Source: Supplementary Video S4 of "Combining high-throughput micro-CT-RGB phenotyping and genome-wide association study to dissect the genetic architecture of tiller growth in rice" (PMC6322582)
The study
The authors build an imaging system that combines X-ray micro-CT and RGB cameras to measure tillers (the shoots of a rice plant) non-destructively in potted plants, and use the traits for genetic association mapping and for comparisons with yield and drought resistance.

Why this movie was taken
To follow the tillers of one living plant under changing water supply. The plant is Zhonghua 11 (Oryza sativa ssp. japonica), scanned daily for 13 days: day 0 before stress, days 1-10 progressive drought, days 11-12 rewatering. The printed label gives treatment and day. Each image is a single-panel transverse section of the tillers, computed by filtered back-projection from 380 X-ray projections over about 228°. There is no stain or marker; the greyscale comes from X-ray absorption, apparently shown with denser material darker. Reconstructions can contain artefacts and leaf blades. System resolution is 97 µm; no scale bar is shown, and section height is not stated.

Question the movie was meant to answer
Do the tillers change in cross-section during drought and rewatering, and if so, how and when?

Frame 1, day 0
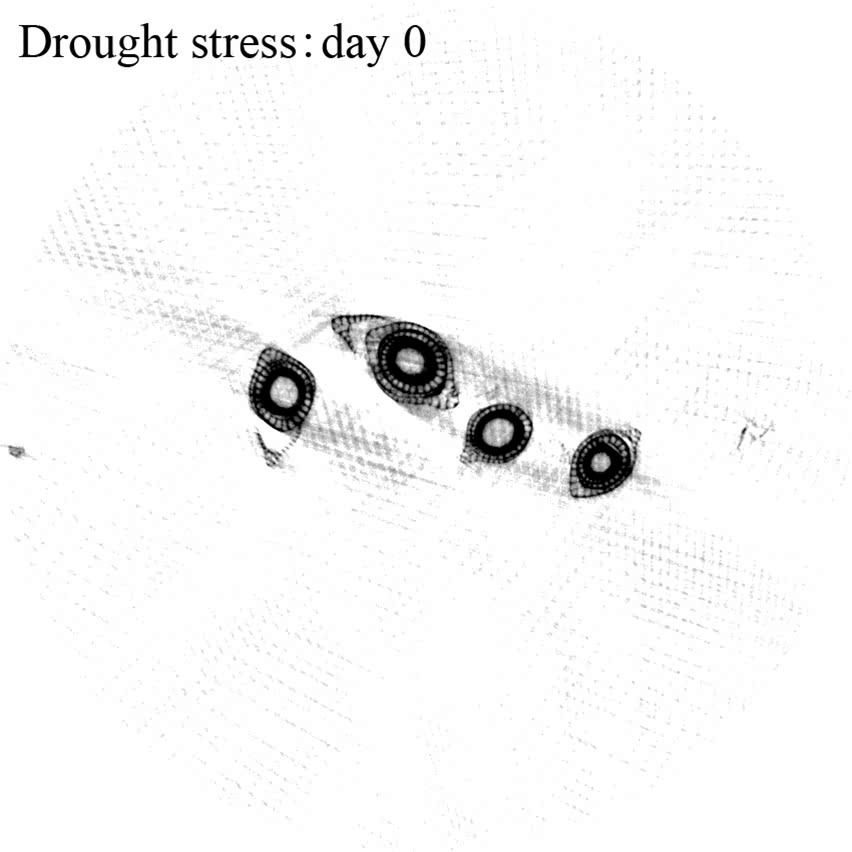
The plant is standing on four tillers at this height, each a culm wrapped in the tubular bases of its leaves, and all look well hydrated before water is withheld. Each culm wall forms a thick, strongly absorbing ring, as expected of water-filled parenchyma with vascular bundles and fibres, around a weakly absorbing centre that is most likely the hollow pith cavity of an elongated internode. Around it, the leaf sheaths form a chambered layer: dense ribs, probably carrying the veins, separate pale compartments that fit the air-filled lacunae of rice sheath aerenchyma. The second tiller carries more than one such layer, and an outer sheath already gapes away from it; the leftmost has a similar loose flap, probably an older sheath or its margin.

Xylem normally replaces the water that leaves transpire, and turgor keeps living walls distended; aerenchyma carries oxygen toward the roots. Drought tests which tissues lose water and volume first, and rewatering tests whether that loss reverses. The stiff culm and the thin, air-filled sheaths could respond quite differently. For now the rings are rounded, the sheaths mostly closely fitted and their chambers open, giving the baseline. Absorption cannot separate water from dry wall material, and individual cells are unresolved.

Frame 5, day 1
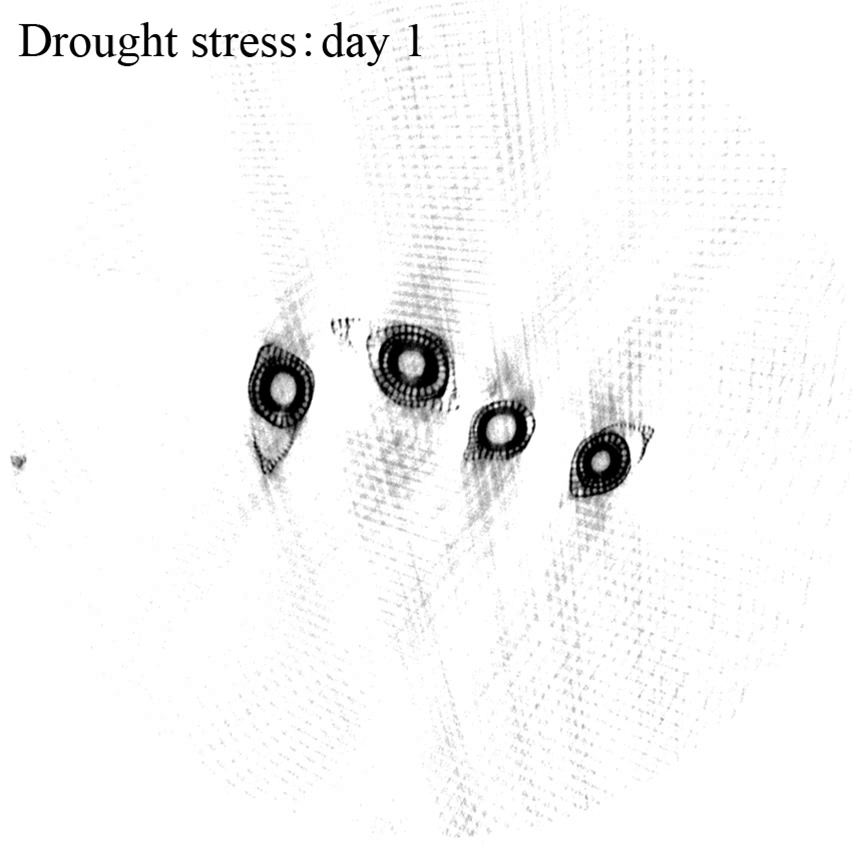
The culms show no convincing loss of volume after one day of drought. All four keep a thick, strongly absorbing wall and an open, rounded centre of about the same width, so the stem tissue is probably still supplied from water left in the soil, although absorption cannot measure turgor.

Any early change is in the outer sheaths. On the rightmost tiller, the outer sheath stands slightly further from the culm, and a pale gap has opened beneath it. The second tiller's outer sheath now appears only as broken ribs. An old sheath drying at its margin could do both, since its thin, air-filled tissue holds little water. However, the streaks run in a different direction from day 0, so the scan may simply be recovering different walls.

The leftmost tiller supports that caution: its supposed flap now appears as a nearly continuous pointed loop, so it is better read as a sheath fold still joined to the tiller, which day 0 captured incompletely.

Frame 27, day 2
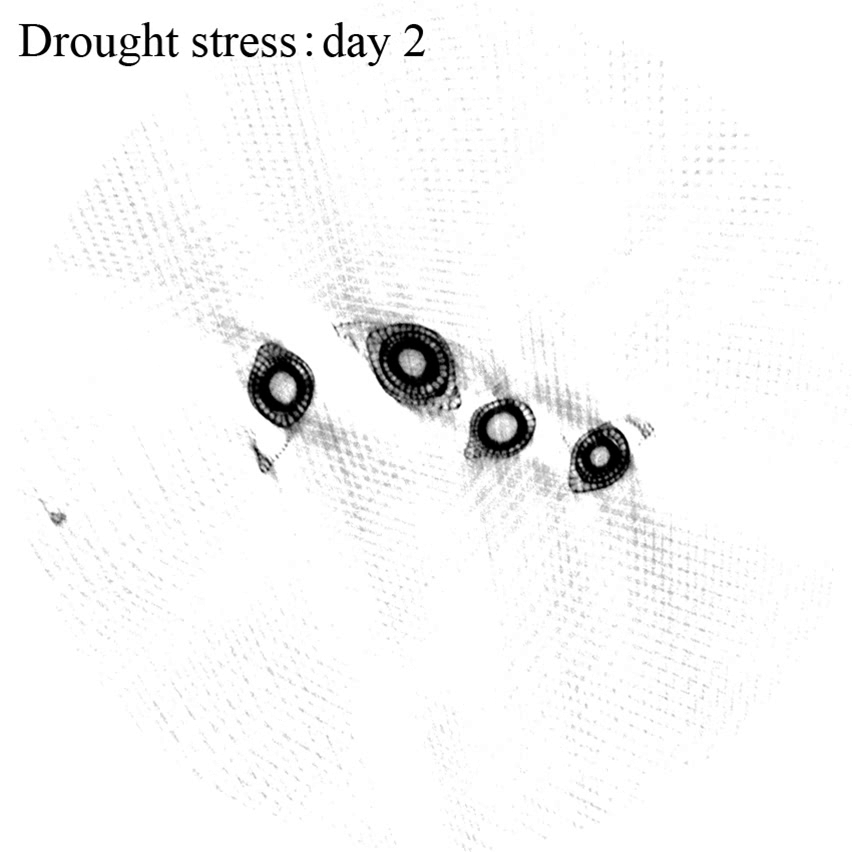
The culms are still holding their volume after two days without water. All four keep a thick, strongly absorbing wall around an open centre of similar width, and the close-fitting sheaths keep their ribs and open chambers. Water uptake from the pot, perhaps helped by some stomatal closure, is probably still balancing transpiration, though an unchanged outline cannot exclude a modest fall in turgor.

The outer sheaths show no consistent drying. The second tiller's outer sheath, only broken ribs on day 1, is again a more continuous chambered layer, with a thin fold reaching out on the side toward the leftmost tiller. That weakens my day 1 suggestion that it was drying. Meanwhile the leftmost fold and the rightmost outer sheath have become fragmentary. Drought should not restore one sheath while erasing others, and the streaks have turned again, so uneven recovery of thin walls explains this better than tearing or collapse.

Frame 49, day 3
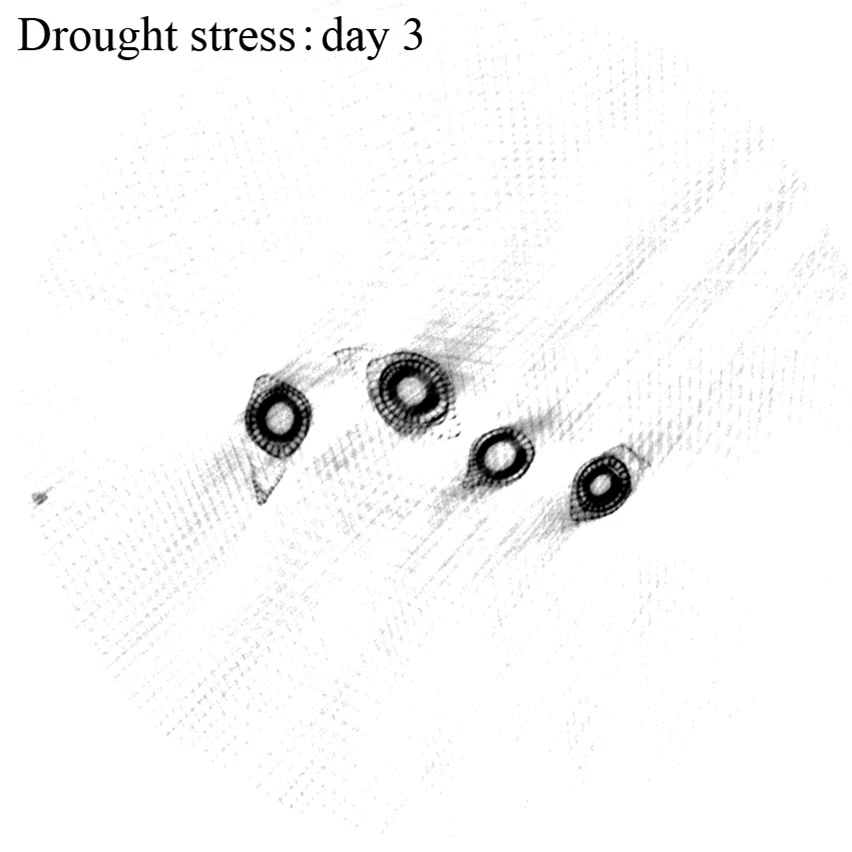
The culms are still keeping their volume on the third day without water. All four walls remain thick and strongly absorbing around an open centre of about the same width, and the inner sheath chambers have not collapsed, so any water deficit is still too small to deform these tissues. Stored water and reduced transpiration may be helping, but neither is measured here.

The second tiller's culm wall is the one place that looks weaker, absorbing less evenly with paler sectors. Local water loss could do this, but those sectors lie roughly along the new streak direction and the wall has not thinned clearly, so I would not call it drying yet.

The leftmost sheath fold is again a nearly complete pointed loop, and the rightmost outer sheath is traceable again, while the second tiller's outer sheath is once more broken into ribs and a separate-looking tip. Tissue torn or collapsed on day 2 would not reappear in place, which supports uneven recovery of thin walls.

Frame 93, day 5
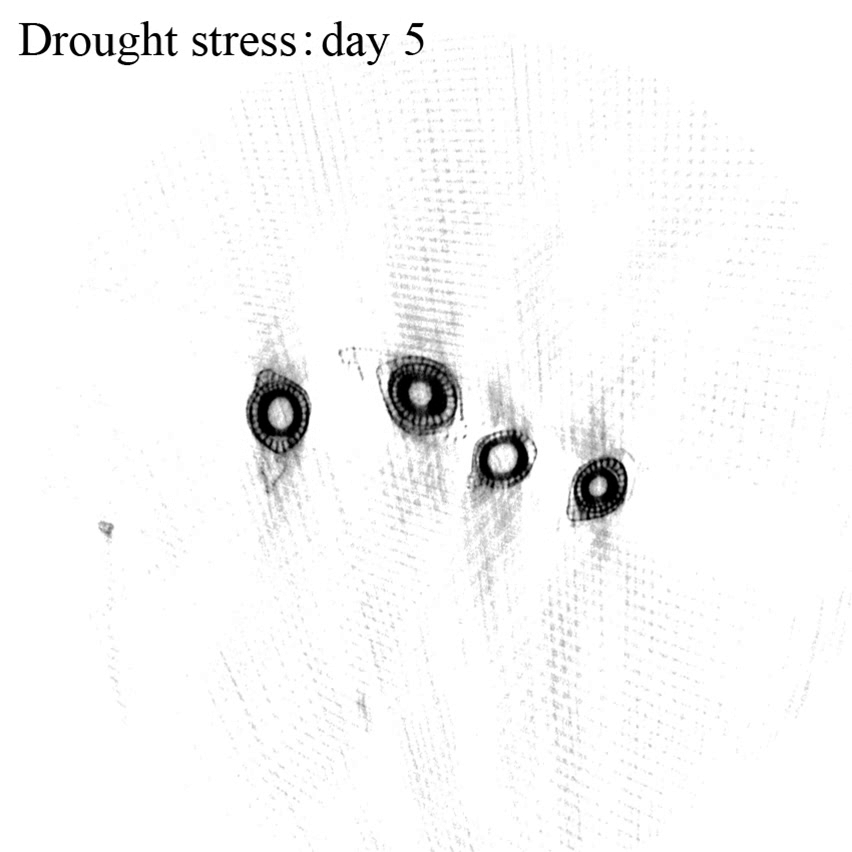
The culms still show no clear loss of tissue after five days without water. All four walls remain thick and strongly absorbing, and the second tiller's wall has lost the paler sectors seen on day 3, so those were not lasting local drying. Its pith cavity looks narrower and the leftmost one more oval, but the oval lies along the new streak direction, so neither is safe evidence of shrinkage.

The sheaths are the better candidates for early water loss. The fairest comparison is day 1, when the streaks ran the same way: since then the close-fitting sheath outline has drawn in by about 3-5% in radius on all four tillers. That is only just larger than the scatter between earlier scans, but four tillers moving the same way fit a small loss of volume in this thin tissue. The single details are weaker evidence. The second tiller's outer sheath is a thin wall across a pale gap where day 3 showed a netted layer, and the leftmost fold is fainter and shorter, but these walls have faded and returned before.

The small separate body beyond the leftmost tiller, perhaps a leaf blade, now lies closer to the tillers. Drooping or rolling is possible, though growth or handling could also move it.

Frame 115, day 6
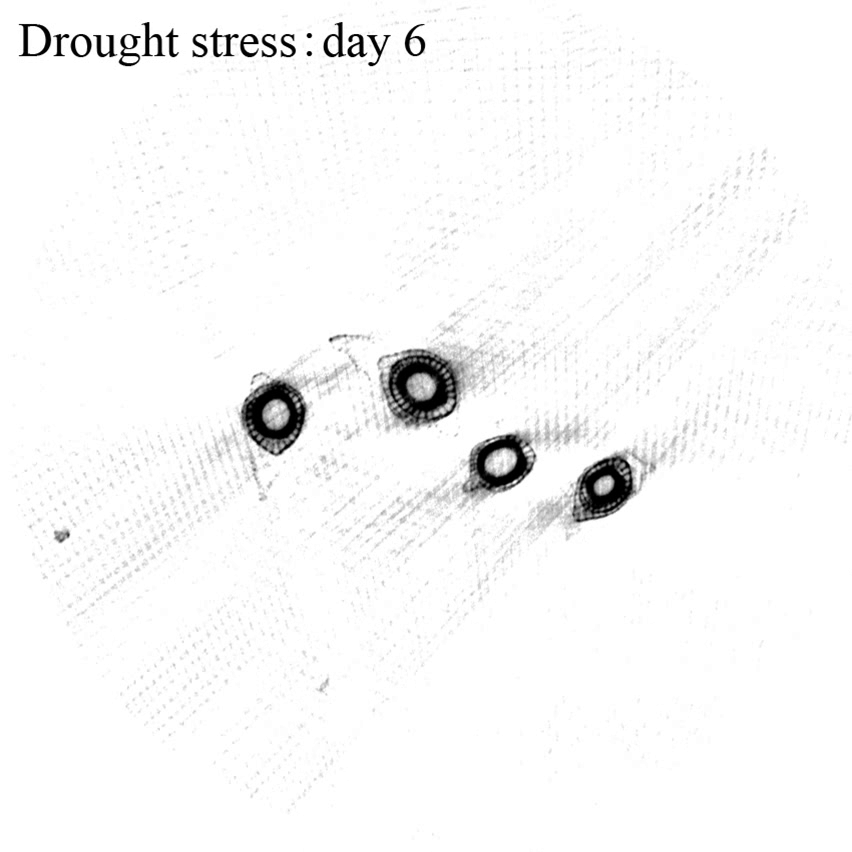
The sheaths are slimming while the culms inside keep their size. Compared with day 3, when the streaks ran the same way, the close-fitting sheath outline has drawn in by about 5-6% in radius on all four tillers, most visibly on the leftmost and second. The pith cavities and the culm walls have not shrunk: the second cavity is wide again, the leftmost one is round again, and both walls remain thick and strongly absorbing. Thin sheath tissue holds little water and lies outermost, so it probably loses volume first, whereas fibres, lignified tissue and stored water help the culm keep its shape. Ordinary ageing of the older sheaths could contribute, and absorption does not show turgor.

The two local hints from day 5 have not held. The second tiller's outer sheath is again netted on the side facing the leftmost tiller, and the lower fold on the leftmost tiller is longer, so those details reflected uneven recovery of thin walls. The overall slimming does not depend on them.

The leftmost tiller's upper sheath bulge, previously chambered and close-fitting, is now a faint, thin loop; an older sheath could be loosening there, but one scan cannot establish that. The separate body, perhaps a leaf blade, has moved away again, which argues against steady drooping toward the tillers.

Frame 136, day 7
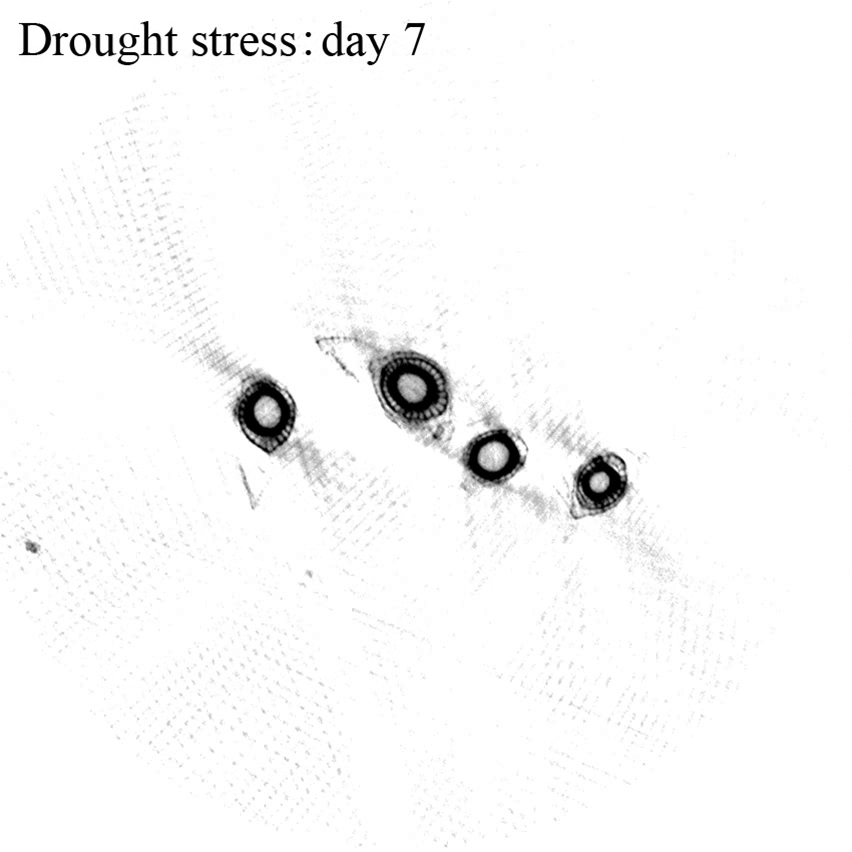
The sheaths keep losing volume on the seventh day without water, while the culms inside still resist collapse. Against days 0 and 2, whose streaks run nearly the same way, the sheath outline is now about 8-16% smaller in radius than on day 0 on every tiller, and the chambered layer is thinner and paler. All four culms keep a strongly absorbing wall around a cavity of about its original size. The second tiller's wall, and perhaps those of the two right-hand tillers, may be slightly thinner, but this is within the scatter between scans. Stiff fibres could hold this shape while living cells lose some turgor.

The two right-hand tillers show the sheath change most plainly. The third has lost the chambered corner on its lower side, and the rightmost tiller's pointed sheath corner has become a thin wall over a pale gap. The loose folds have degraded as well: the second tiller's, densely netted on day 0, is reduced to thin single lines, and the leftmost one to a bare strip. Matched streak directions make uneven recovery a poorer explanation than real drying, although natural ageing of old sheaths could add to it.

The leftmost tiller's thin upper loop has gone, replaced by a blurred, close-fitting layer, so the loosening suggested there on day 6 has no support.

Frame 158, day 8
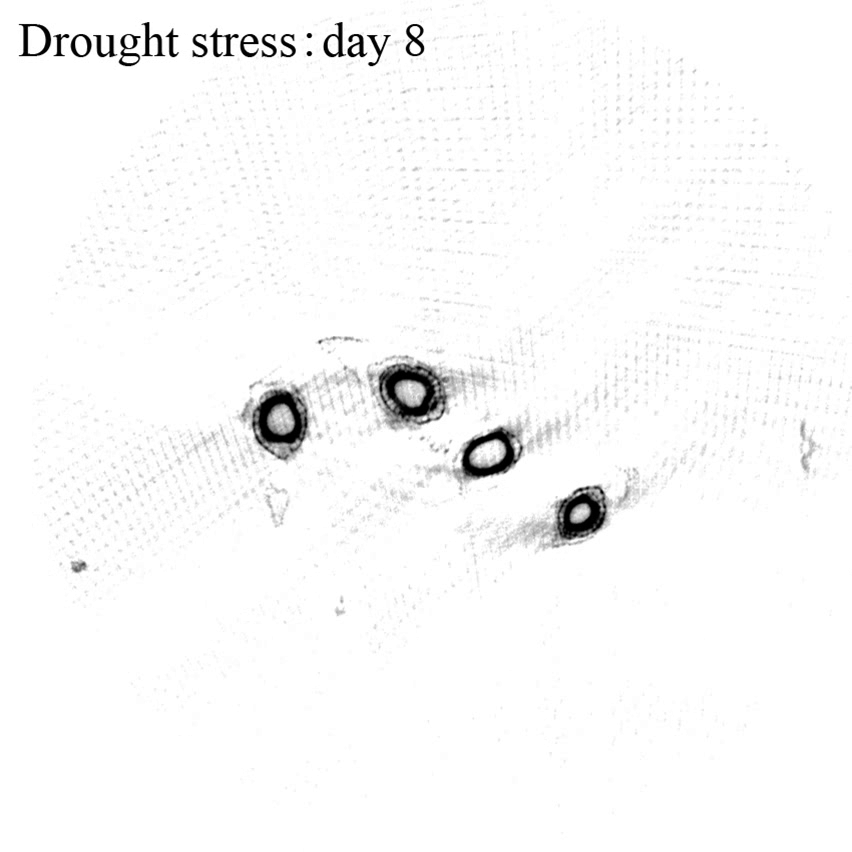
The culms themselves have now begun to fail, after days in which mainly the sheaths lost volume. The walls of the three left-hand culms are about 15-20% thinner than on day 7, while the rightmost wall has hardly thinned yet. Shape is changing too: the third culm is squeezed into an oval, flatter than in earlier scans with the same streak direction, and the second has a corner in its cavity. The pith cavities keep about their former area, so the loss is from the wall tissue.

The sheaths take their largest one-day step. Their outline draws in by a further 7-13% in radius on all four tillers, regular ribs and open chambers give way to narrow, beaded layers, the third tiller's sheath almost vanishes, and the leftmost fold is a small, crumpled loop.

Probably soil water can no longer match water loss, and parenchyma that had buffered the deficit is losing turgor and pulling its walls inward. Stiffer fibres and veins would resist, making the shrinkage uneven. The still strongly absorbing walls do not exclude water loss, because shrinking also packs dry material together.

The rightmost tiller has swung to a new angle but is no further from its neighbour, and the leftmost and second stand about 10% closer together; wilting foliage or handling could do either. Rewatering will test whether the collapse is reversible.

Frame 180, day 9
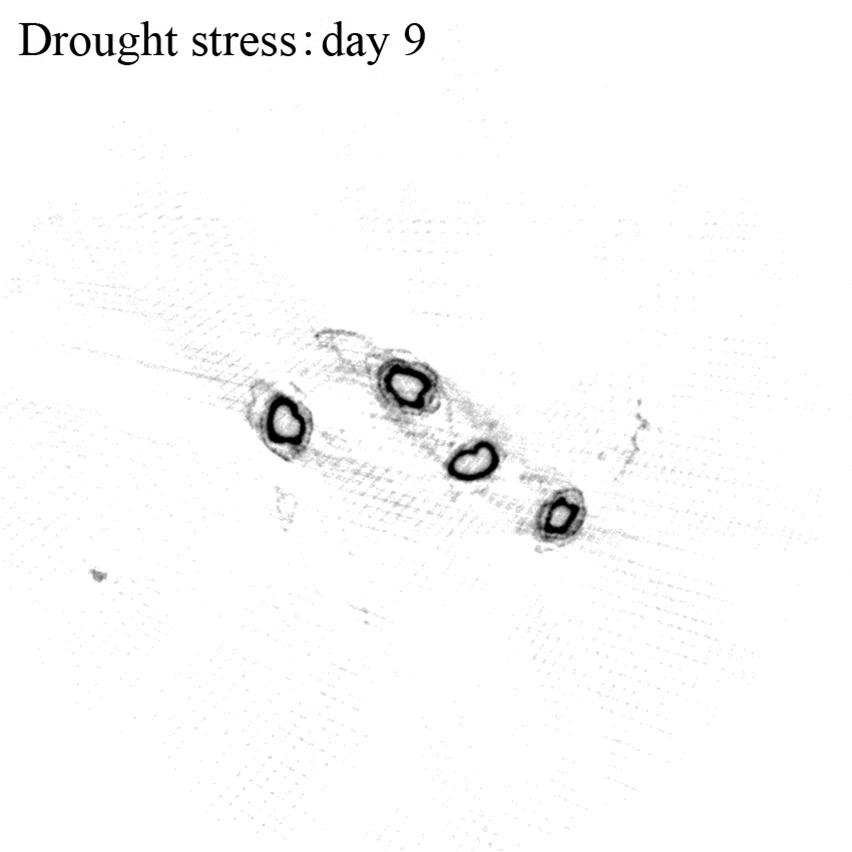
The culms have gone from shrinking to buckling. All four walls are now clearly thinner, by about 30-35% since day 7, with the rightmost joining the other three, and parts of them have folded inward: the third culm is kidney-shaped with a deep notch, the leftmost is dented on the side facing the second, and the second and rightmost have become angular. The dents face different ways, so directional streaks do not explain them, and their persistence supports day 8 as the start of culm collapse.

A hollow stem resists bending of its wall through wall thickness and, in living parenchyma, turgor. Losing both would probably let weaker sectors cave in between stiffer strands of fibres and vascular bundles. The pith cavities are distorted but still open, so most of the loss is from the wall tissue.

The rightmost culm has also shrunk away from its sheath, leaving a paler gap. The third tiller's sheath is barely detectable, and its culm buckles most, perhaps because it has lost outside support, although thin sheaths have dropped out of scans before.

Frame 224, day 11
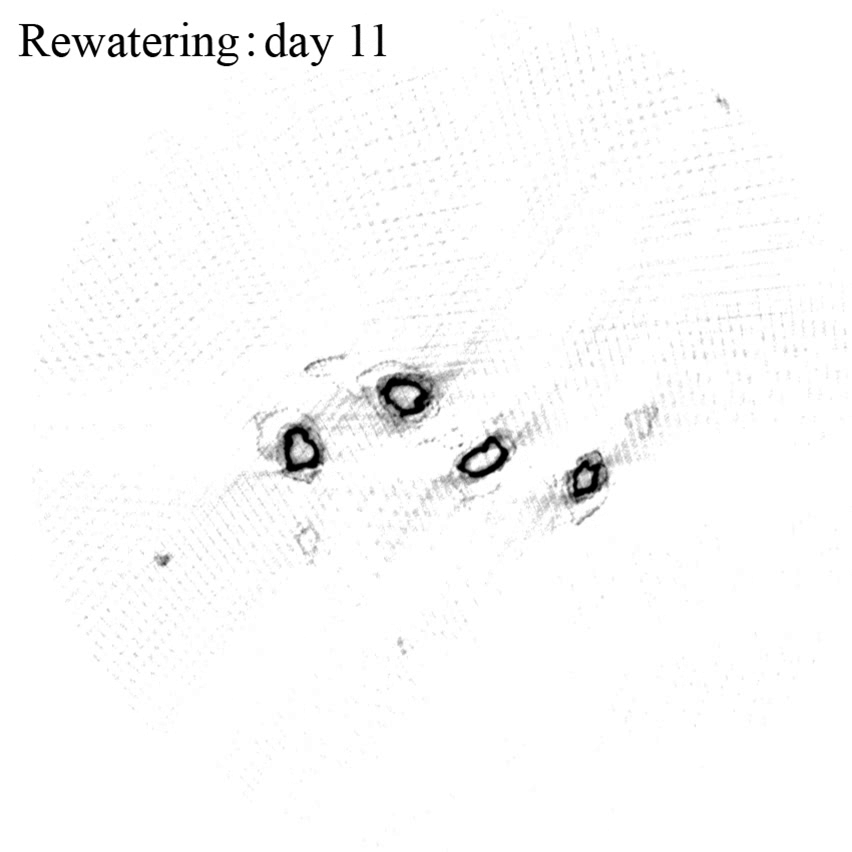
Rewatering has not yet restored the tillers, and the culms are even more closed in than on day 9. The collapse continued through the last drought day, when the leftmost culm pinched inward and the rightmost narrowed, and the pith cavities narrow a little further in the first rewatering scan. They are now about 18-28% smaller than on day 9, although the thinned walls have changed little. The leftmost remains dented toward the second, the second keeps a notch, and the rightmost is small and angular. The third culm keeps its notch and is flatter, partly along the streak direction, so there is no sign of reinflation.

Refilling parenchyma requires working roots, continuous xylem and intact membranes. Embolised vessels could be slowing delivery, or the cells may have died; a wall dried into a buckle may also resist reopening. The interval between watering and this scan is unknown, so delay and permanent damage remain possible.

Sheath strips stand away from the second and rightmost culms, fitting shrunken stems. Faint ribs are again traceable around the third, weakening my day 9 suggestion that sheath loss caused its severe buckling.

